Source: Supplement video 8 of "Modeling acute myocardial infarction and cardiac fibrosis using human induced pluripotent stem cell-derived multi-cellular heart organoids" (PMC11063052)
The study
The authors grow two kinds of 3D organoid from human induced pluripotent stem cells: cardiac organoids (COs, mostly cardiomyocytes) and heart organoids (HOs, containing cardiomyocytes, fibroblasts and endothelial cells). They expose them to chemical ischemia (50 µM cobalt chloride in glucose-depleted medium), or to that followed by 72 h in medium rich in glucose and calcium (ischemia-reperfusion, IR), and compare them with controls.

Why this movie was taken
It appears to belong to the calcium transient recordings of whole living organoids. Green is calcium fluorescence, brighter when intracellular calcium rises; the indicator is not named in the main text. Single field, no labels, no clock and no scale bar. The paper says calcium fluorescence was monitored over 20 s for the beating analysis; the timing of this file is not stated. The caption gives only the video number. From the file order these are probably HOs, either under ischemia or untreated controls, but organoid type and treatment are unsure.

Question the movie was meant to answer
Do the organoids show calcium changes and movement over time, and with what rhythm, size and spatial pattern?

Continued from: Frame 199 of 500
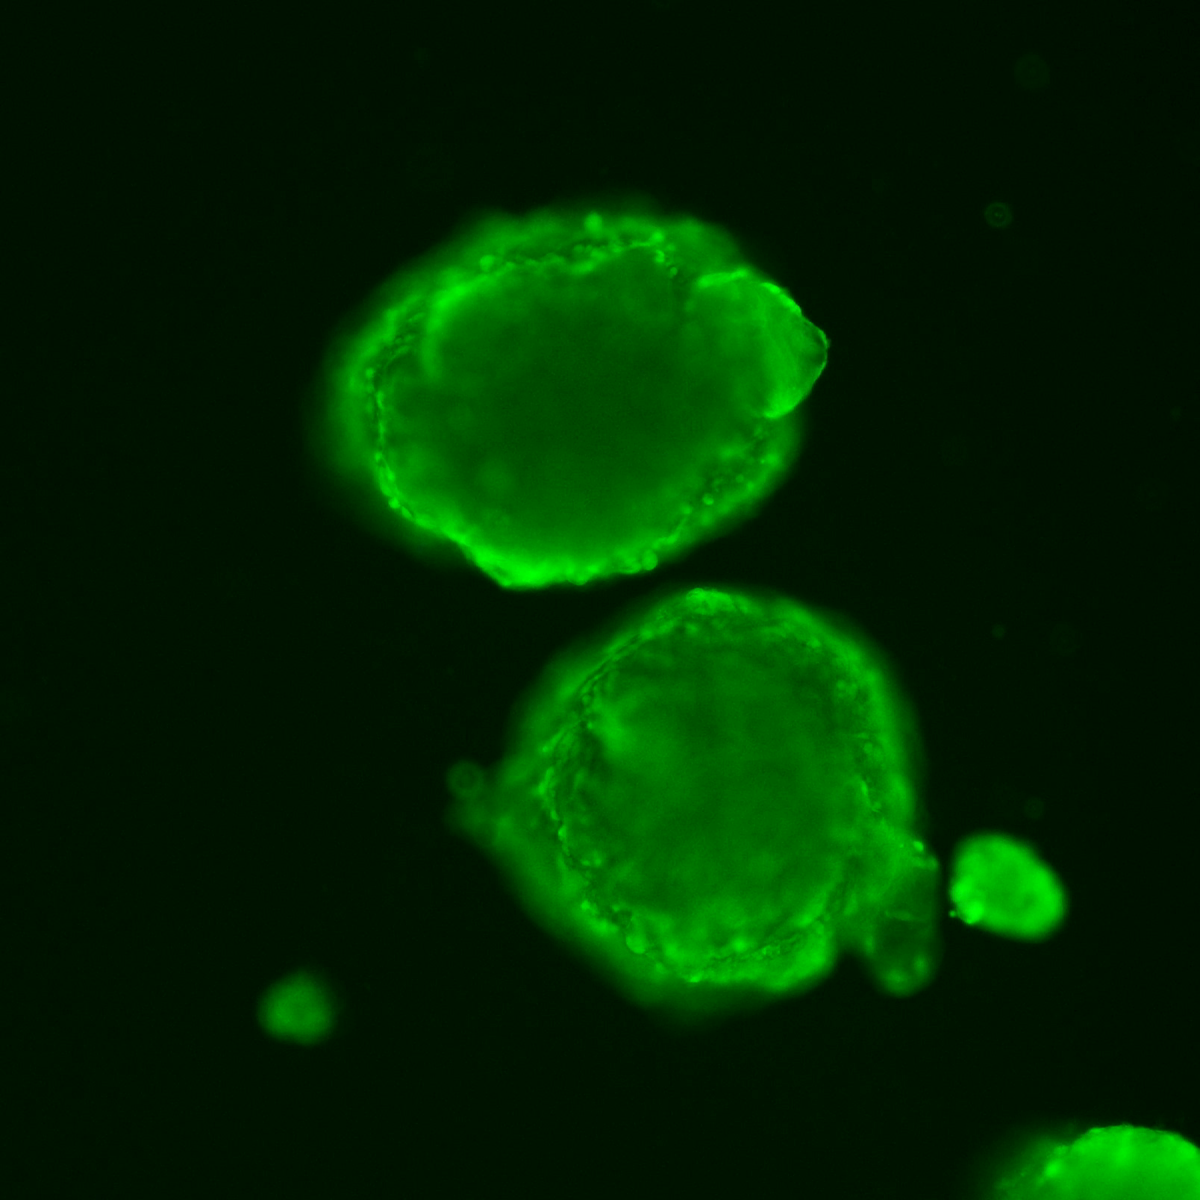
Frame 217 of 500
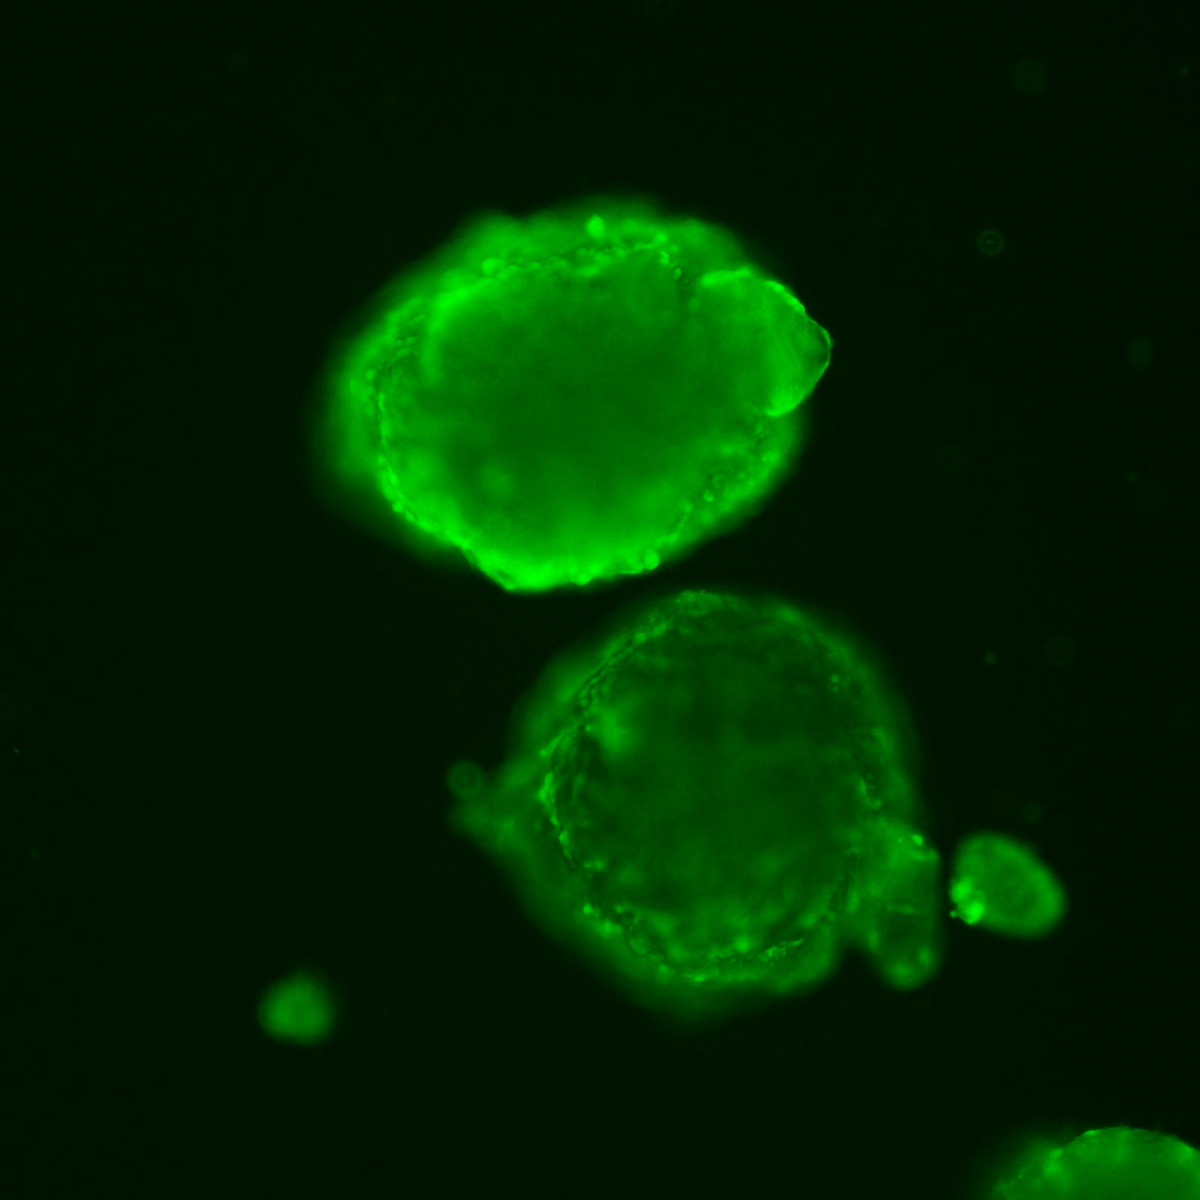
The oval organoid fires again while its round neighbour has almost finished clearing calcium, so the two are once more in opposite phases. The oval tissue rests through frame 208 and is bright across rim and centre in the next image. The recording holds that image from 209 to 216, so the onset lies somewhere in this gap, about 33-41 frames after its last beat. That is compatible with its regular spacing of about 35 frames.

The round organoid dims from 199 and is near baseline by about 208, leaving the same bright patch inside its rim, as expected of dye-rich or non-cycling cells. The free aggregate is still high at 208 and low in the next image, so its long plateau recurs, but the missing frames hide how abruptly it ended. The smallest aggregate refires near 205-208, on its roughly 14-15-frame rhythm, and the partly visible organoid fades.

The round body swings back from its turn as calcium falls and then rests, returning the flank bud with it, again without a clear transient in the bud.

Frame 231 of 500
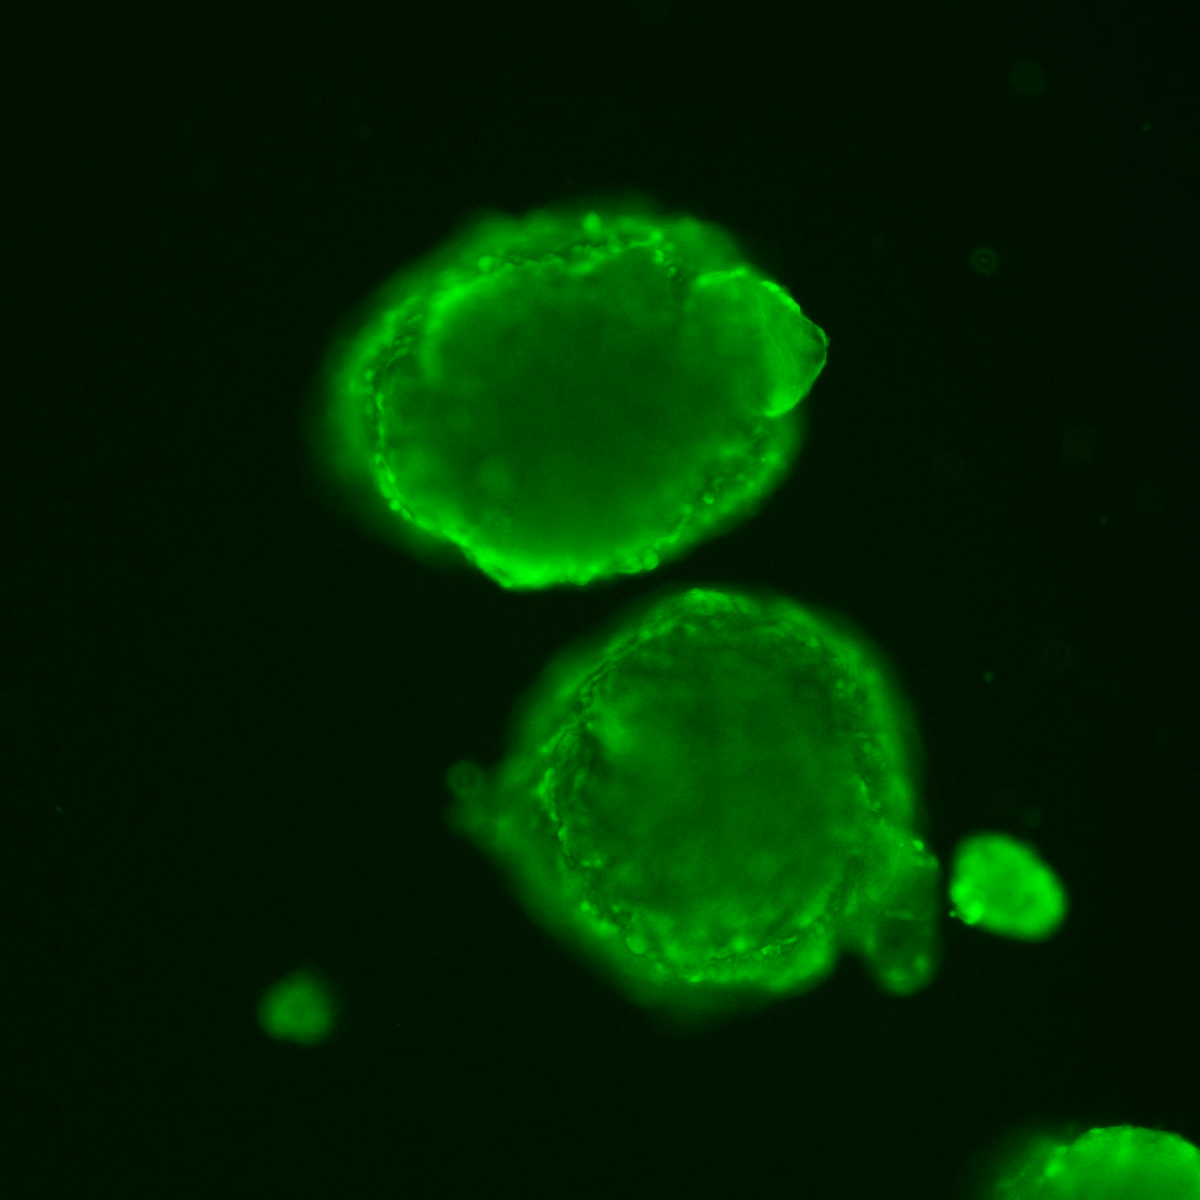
The round organoid beats again while the oval one is still clearing calcium. Its tissue rests at frame 217 and is lit across rim and centre by 219, peaks around 222-226, and is already dimming by 231. The free aggregate stays at rest through 224, begins to rise at 226 and is bright by 229-231, so its lag has grown to about seven frames.

The growing lag is what two steady pacemakers would give, one near 32 frames in the aggregate and one near 30 in the round organoid. Since the tissues lie side by side yet keep slipping, they are not electrically coupled in any effective way.

The partly visible organoid follows the round one by 222, about three frames later. That delay has lengthened since their first near-simultaneous beats, so their periods are probably similar rather than linked. The smallest aggregate fires at 219 and clears by about 226. The round body turns by about 2° with this beat, again a few frames after its calcium rises, and the dim flank bud is carried with it.

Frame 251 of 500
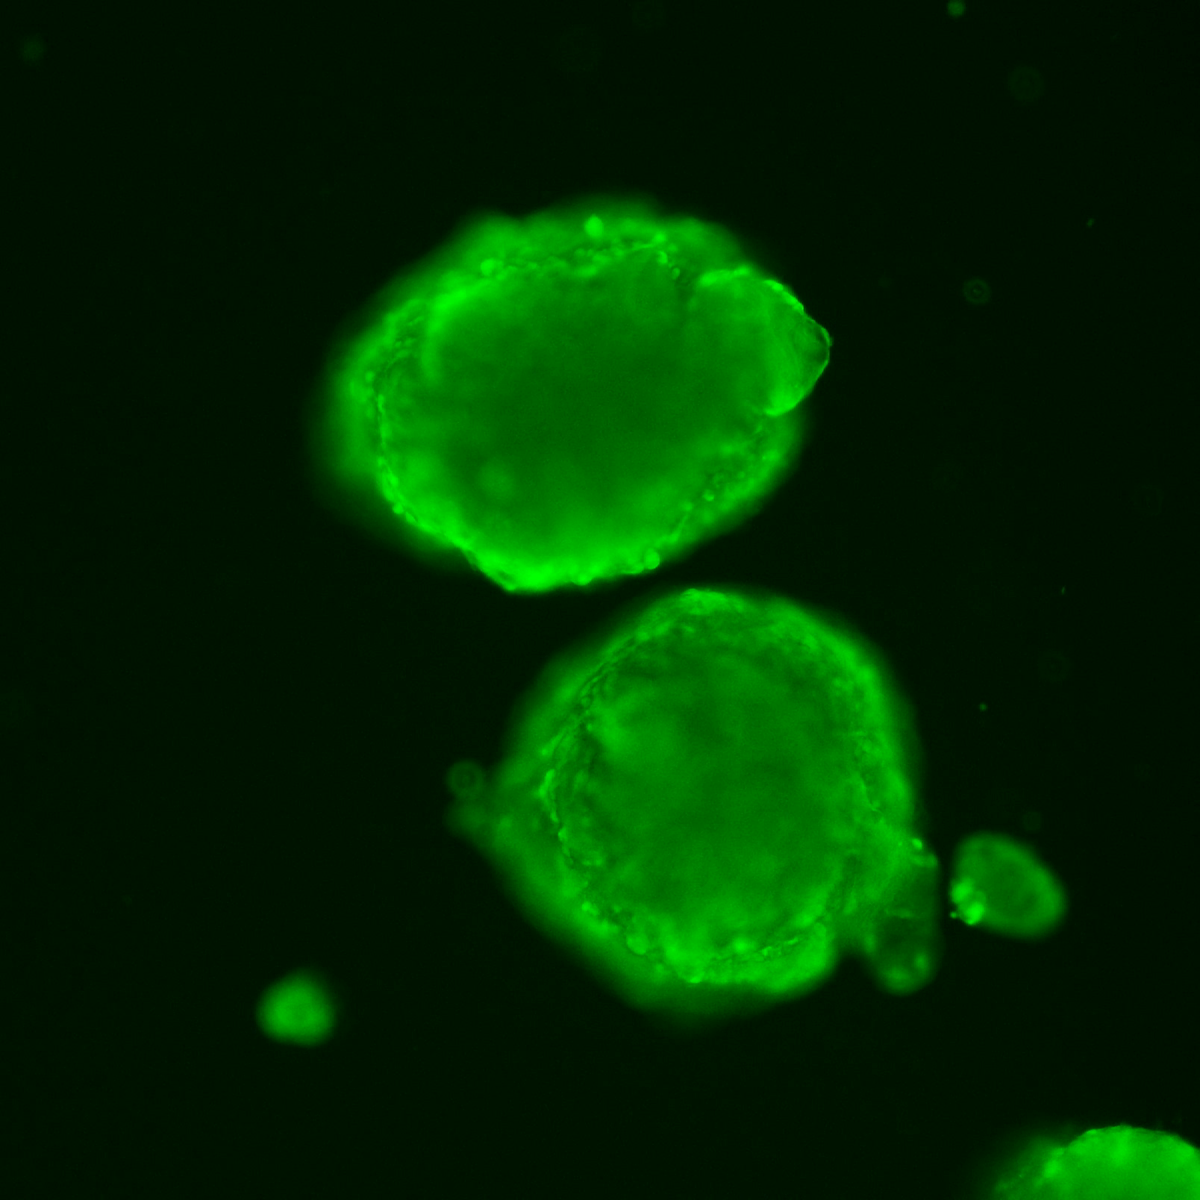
The large organoids return to beating nearly together, with the oval one now firing first. Its calcium is low at frame 242 and high in the image held from 243 to 247, and it is still high at 251, when the round organoid, barely rising at 248-250, is lit across rim and centre. The oval tissue fired about 35 frames after its last beat and the round one about 30 after its own, so both keep their periods. The oval organoid has now slipped back by nearly a full round-organoid beat since they were last in step, which is why it appears to lead again. The partly visible organoid lights up within the same step as the round one.

The free aggregate holds its calcium plateau through 241 and is low by the held image, again compatible with a long action potential, though the skipped frames exaggerate how sharply it ends. The smallest aggregate fires near 234 and 248, keeping its faster rhythm. The round organoid's body is back at its resting angle before this beat, and its flank bud remains dim.

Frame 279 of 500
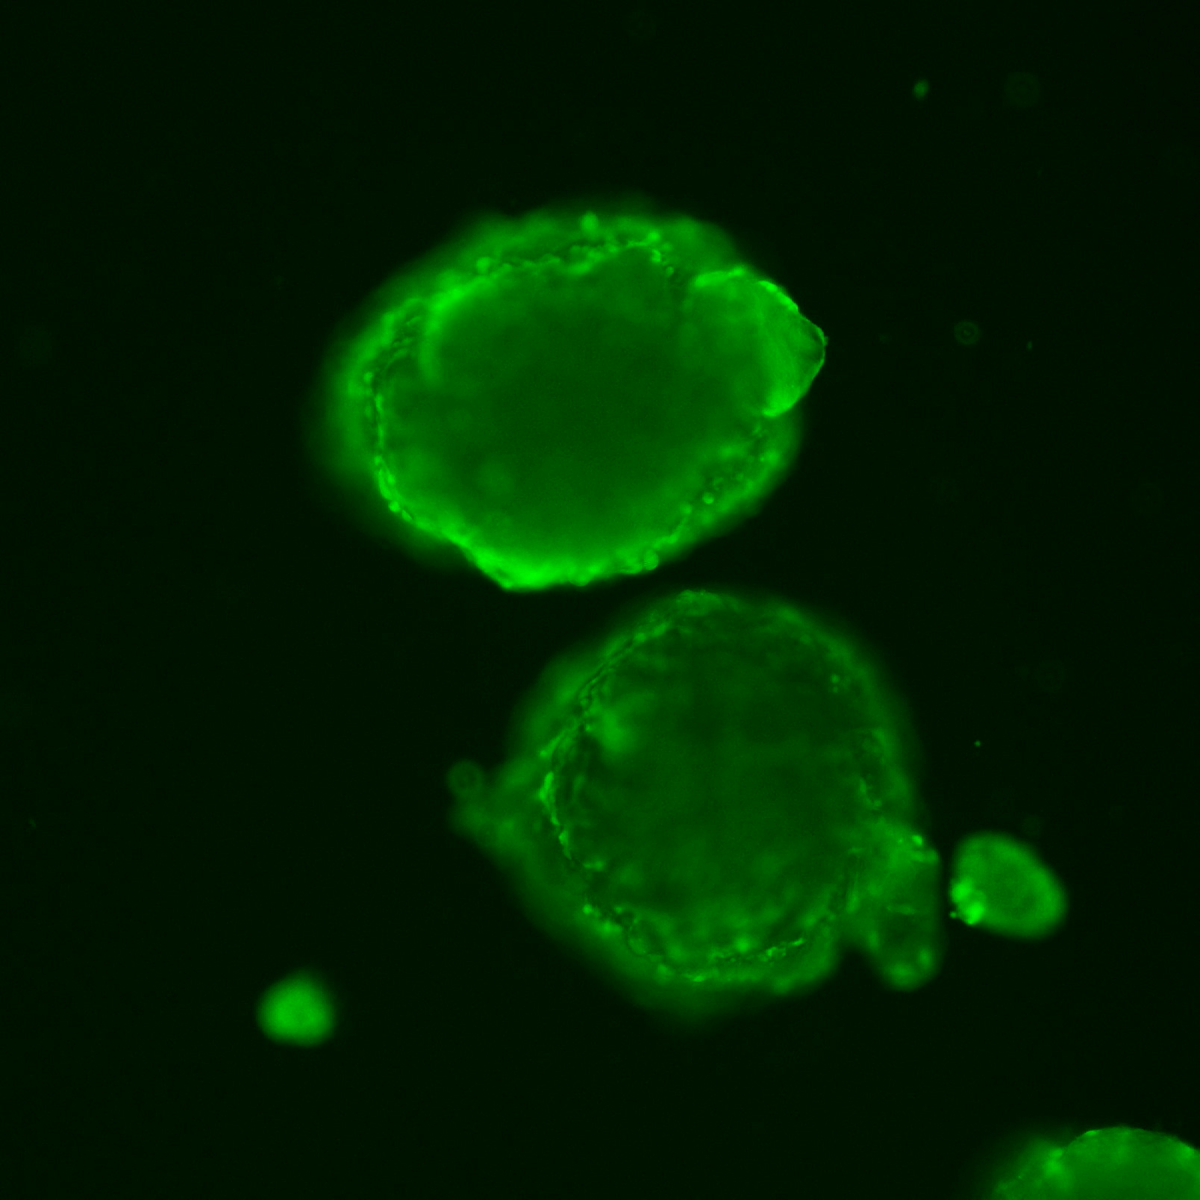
The three largest organoids clear calcium from their nearly coincident beat and return to rest, none clearly refiring by frame 279. The round organoid stays high through 256, dims from 260 and is near baseline by 270. The oval one fired about seven frames earlier yet reaches half-decay at the same time, near 260-262, and settles around 270-274, so its transient again lasts longer. Its next beat is due about now at its 35-frame spacing, and a very slight brightening at 278-279 may be the start of it.

The free aggregate rests until 256, fires by 260 and holds calcium high through about 274, then is falling by 275-279. That keeps its roughly 32-frame period and long plateau, probably a prolonged action potential, while its neighbour is already at rest. The smallest aggregate refires near 265 and 279, still every 14-15 frames.

The round body turned by about 2° with its beat and swings back by about 265 as its calcium falls. The flank bud returns with it, without its own transient, while the free aggregate beside it stays nearly put, again supporting passive pulling.

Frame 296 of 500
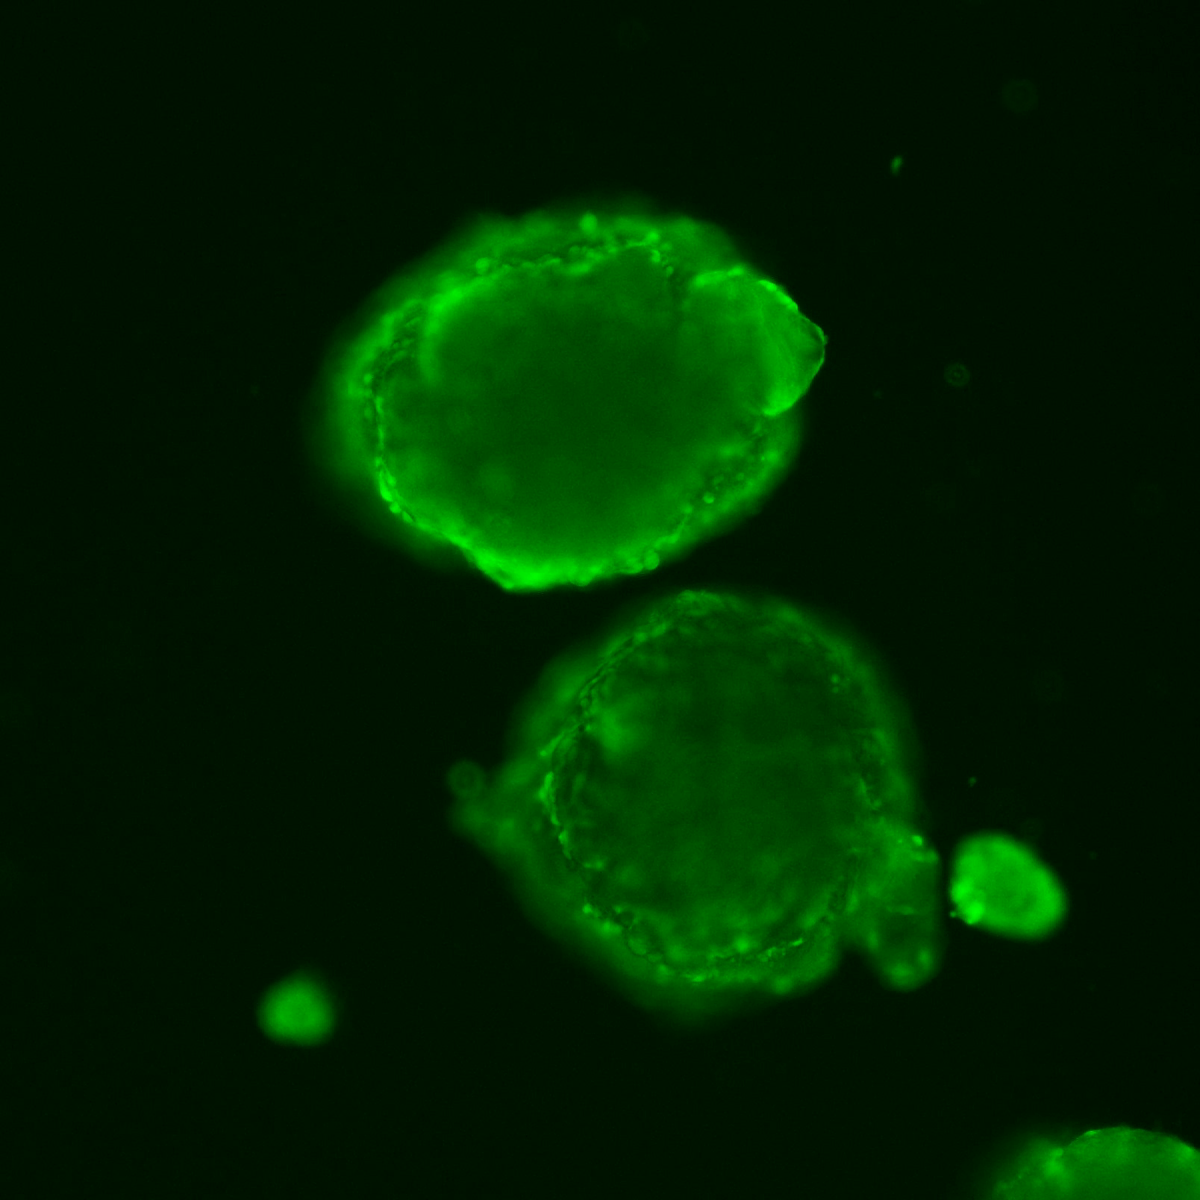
The three largest organoids beat almost together: the round, oval and partly visible tissues all go from low calcium at frame 279 to high in the next image. That image is held from 280 to 287, so the order of firing within the gap is lost. The oval organoid led the round one by about seven frames last time; with periods of about 35 and 30 frames, that lead should by now have shrunk to almost nothing, so this near-coincidence is what two separate regular pacemakers would produce in passing.

The round organoid has cleared most of its calcium in the following image, held from 288, whereas the oval tissue is still raised and has settled by the image at 295-296. Differences in calcium removal or action-potential length could explain this.

The free aggregate rests while its neighbour is lit, is high in the next image and is still raised at 296, repeating its late, sustained transient. The smallest aggregate is dim and then raised again over the same images, compatible with its faster rhythm.

The round body is again turned by about 2° while its calcium is high and is back near its resting angle by 296. The flank bud goes with it and shows no clear transient.

